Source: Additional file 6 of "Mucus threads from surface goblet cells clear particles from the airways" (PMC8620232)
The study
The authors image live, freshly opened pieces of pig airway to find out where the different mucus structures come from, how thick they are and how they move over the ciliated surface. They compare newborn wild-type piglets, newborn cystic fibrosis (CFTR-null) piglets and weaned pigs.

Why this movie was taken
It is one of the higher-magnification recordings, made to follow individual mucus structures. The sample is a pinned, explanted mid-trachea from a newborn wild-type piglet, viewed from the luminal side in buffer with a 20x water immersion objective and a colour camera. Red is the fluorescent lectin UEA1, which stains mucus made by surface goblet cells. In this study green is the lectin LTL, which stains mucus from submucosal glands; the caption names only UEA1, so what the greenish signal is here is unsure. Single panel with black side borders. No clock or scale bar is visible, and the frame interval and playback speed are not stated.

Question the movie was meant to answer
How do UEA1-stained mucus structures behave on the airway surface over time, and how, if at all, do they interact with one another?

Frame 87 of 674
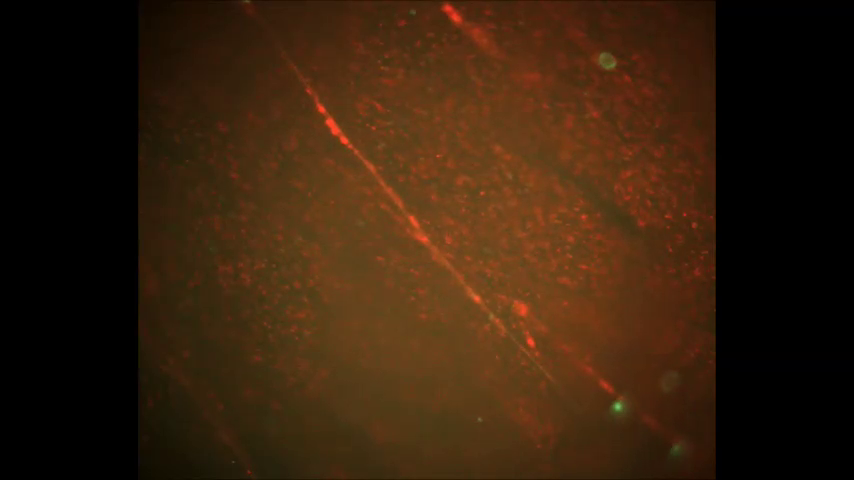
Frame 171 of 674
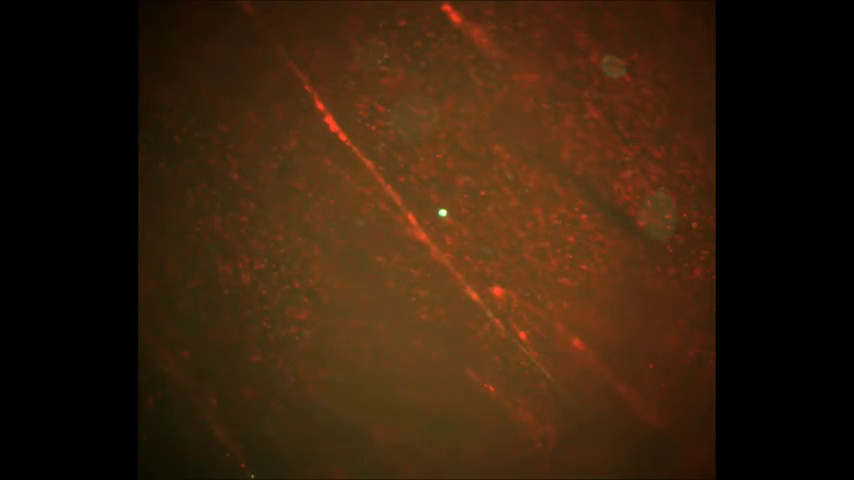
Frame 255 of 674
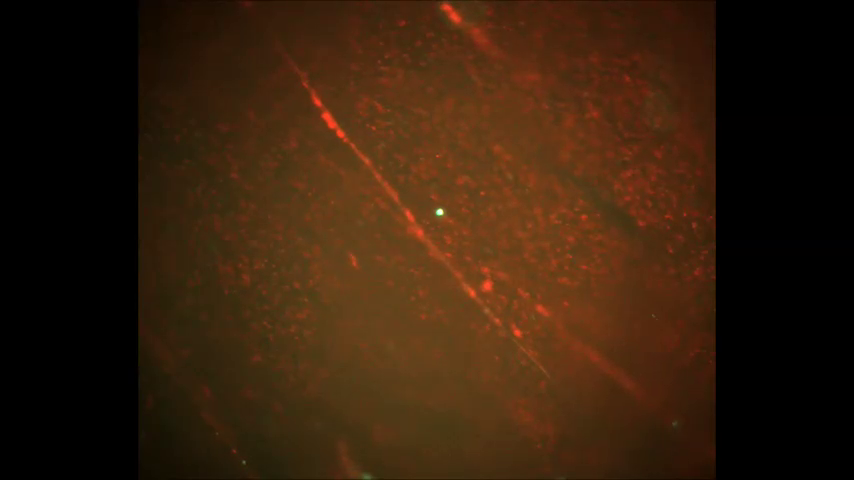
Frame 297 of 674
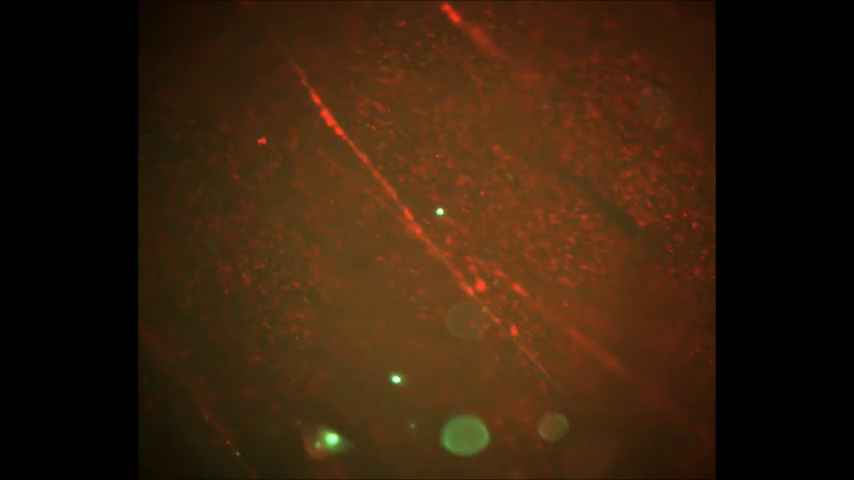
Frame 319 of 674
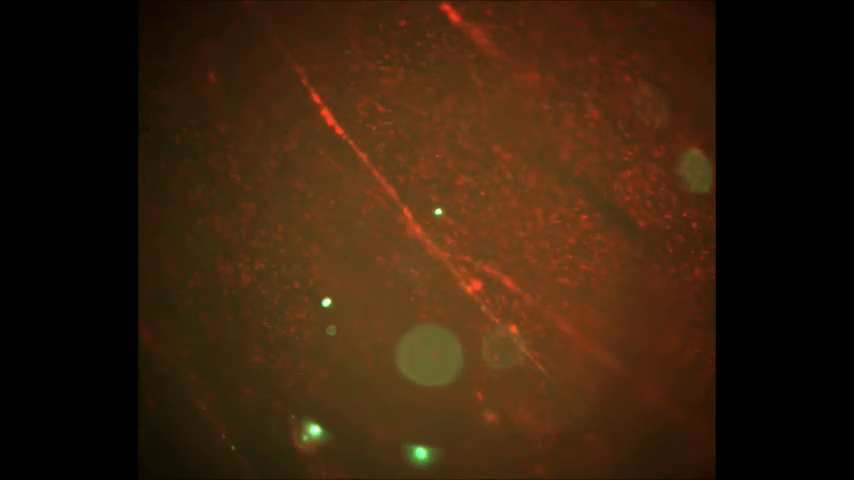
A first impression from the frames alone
A pale body stalls, travels back against transport, then goes forward again. Frames: a ring-shaped body moves downstream to about frame 87, halts to about 116, creeps back upstream, and retreats faster between about 193 and 250, by several of its own diameters. It then creeps forward and by about 459 is near its first stopping place. Other bodies cross the same flank in the normal direction during this time; one passes over its projected position around 346 and neither is deflected. The notes do not mention this reversal. Inference: it may hang on an unstained elastic tether that recoils and reloads. Alternatively, it may sit higher, in a slow return flow above the ciliary stream, since it blurs as it retreats. Identity is read across gaps of up to about 20 frames, so a swap with a second pale body is possible.

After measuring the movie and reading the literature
Particle on a mucus strand moves back upstream
In one event in a healthy piglet windpipe, a small cell-like particle was carried forward, halted, moved back about 0.1 mm against the flow along with a faint stained mucus strand, and later left forward, which would fit a strand held at one end like a leash.

Cilia should carry everything one way. In this wild-type piglet trachea one pale, cell-sized body does not: one event, in one movie. It enters with the stream at about frame 45, halts at about 100, creeps back, moves upstream quickly between 223 and 239, inches forward for 200 frames and leaves downstream. The retreat is about 80 pixels, or 90 um by the bar in the source figure.

The reader feared that two bodies had been confused. The track is continuous, and contrast times area is roughly kept while the disc widens from 14 to 40 pixels and narrows again; it dips in the fast phase, where continuity alone carries the identity. Drift and refocus are excluded: tissue moved no more than 0.3 pixel and a test shift was recovered. One of 55 long tracks went back more than 9 pixels, this one.

The reader offered an unstained tether or a return flow. The red channel adds a carrier. The body rides with a dim UEA1-positive strand whose bright head lies 38 pixels ahead. Head and body stall and creep back together (r = 0.99, frames 97-223). The red kymograph appears to show the fast retreat, slow advance and exit too, but there the head was too faint to measure. Some results sit badly with a simple leash: head and body do not keep a fixed distance (38, then 45, then 28-30 pixels), the red glow lies mostly upstream of the body after the retreat, and the retreat is steady rather than a decaying snap.

A general return flow is disfavoured, since a more blurred body and another track went forward on the same flank during the retreat. A local eddy or a pull from another mucus structure remains possible. The best account is a strand held upstream, stretched by cilia, pulled back, drawn out again and released. Elasticity, anchor and upward lift are inferred; none was tested.

The paper describes this movie only as assemblies docking on a long thread, and I found no mention of recoil. Fig. 4B includes the body at its stall, unmarked. Recoil of strands with cargo is known from CF pigs, with elastic gland strands as the explanation, and goblet-cell mucin is thought to hold piglet bundles. What is left as new is one wild-type, UEA1-stained case followed through a whole cycle. It was not verified in the one other movie opened, so it ranks as a new case of a known kind.

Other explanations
1. Strand dragged back by another mucus structure, or by changing links to one, rather than by its own elasticity: 20%. A large body passed within about 75 px at 205-223 just before the fast phase, and another large body passed near the release; neither link was tested.
2. Local eddy or return flow: 15%. Against a general return layer, a more blurred, apparently higher body (track 151-261) and another flank track (229-255) went downstream during the retreat. Clearly sharper bodies crossed only at other times (for example about 427), so a layer at exactly this height is not excluded by counts, and height from blur is inferred.
3. Two bodies swapped: about 2%.
4. Stage shift or refocus: below 1%.
5. Unstained tether, as the reader proposed: not needed for the stalled phase, where a UEA1-stained carrier is measured; not excluded upstream, where no anchor was found.

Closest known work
PMC9060506 (opened by keyword passages), the nearest: in CF pigs particles move forward then abruptly recoil, and strands retract ex vivo in saline; explained by elastic strands anchored in gland ducts. Recoil in 71% of CF pigs after saline and 9% at baseline; inspiratory airflow did not cause it in saline-treated non-CF pigs. Same: forward, stop, backward movement of a strand with cargo. Differs: CF, gland strands, abrupt; here one wild-type UEA1-positive strand, slower, followed through retreat, slow advance and exit.
PMC5596833 (passages): intermittent piglet bundles thought to be held at several sites by goblet-cell MUC5AC; no backward movement in passages seen.
PMC10661087 (passages): model of strands with breakable bonds to goblet cells; no observed recoil in passages seen.
PMC13345036 (passages): lag from strand tethering on wild-type airways; no recoil wording found.
PMC8620232: source paper. Left as new: a single wild-type case seen at cellular scale.

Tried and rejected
Rejected: body swap, stage drift, refocus, frame splice. The first threshold tracker jumped to a brighter passer-by at about 339 and was replaced. The automatic survey follows this body only to 323. Red head tracking failed between about 225 and 439. No anchor could be located. The link between retreat and a passing large body was noted, not tested. The movie 5 survey used a guessed transport axis, with two unverified backward hits. Not possible here: cutting or reducing the tether, bead tracking at set heights, a second mucin label.

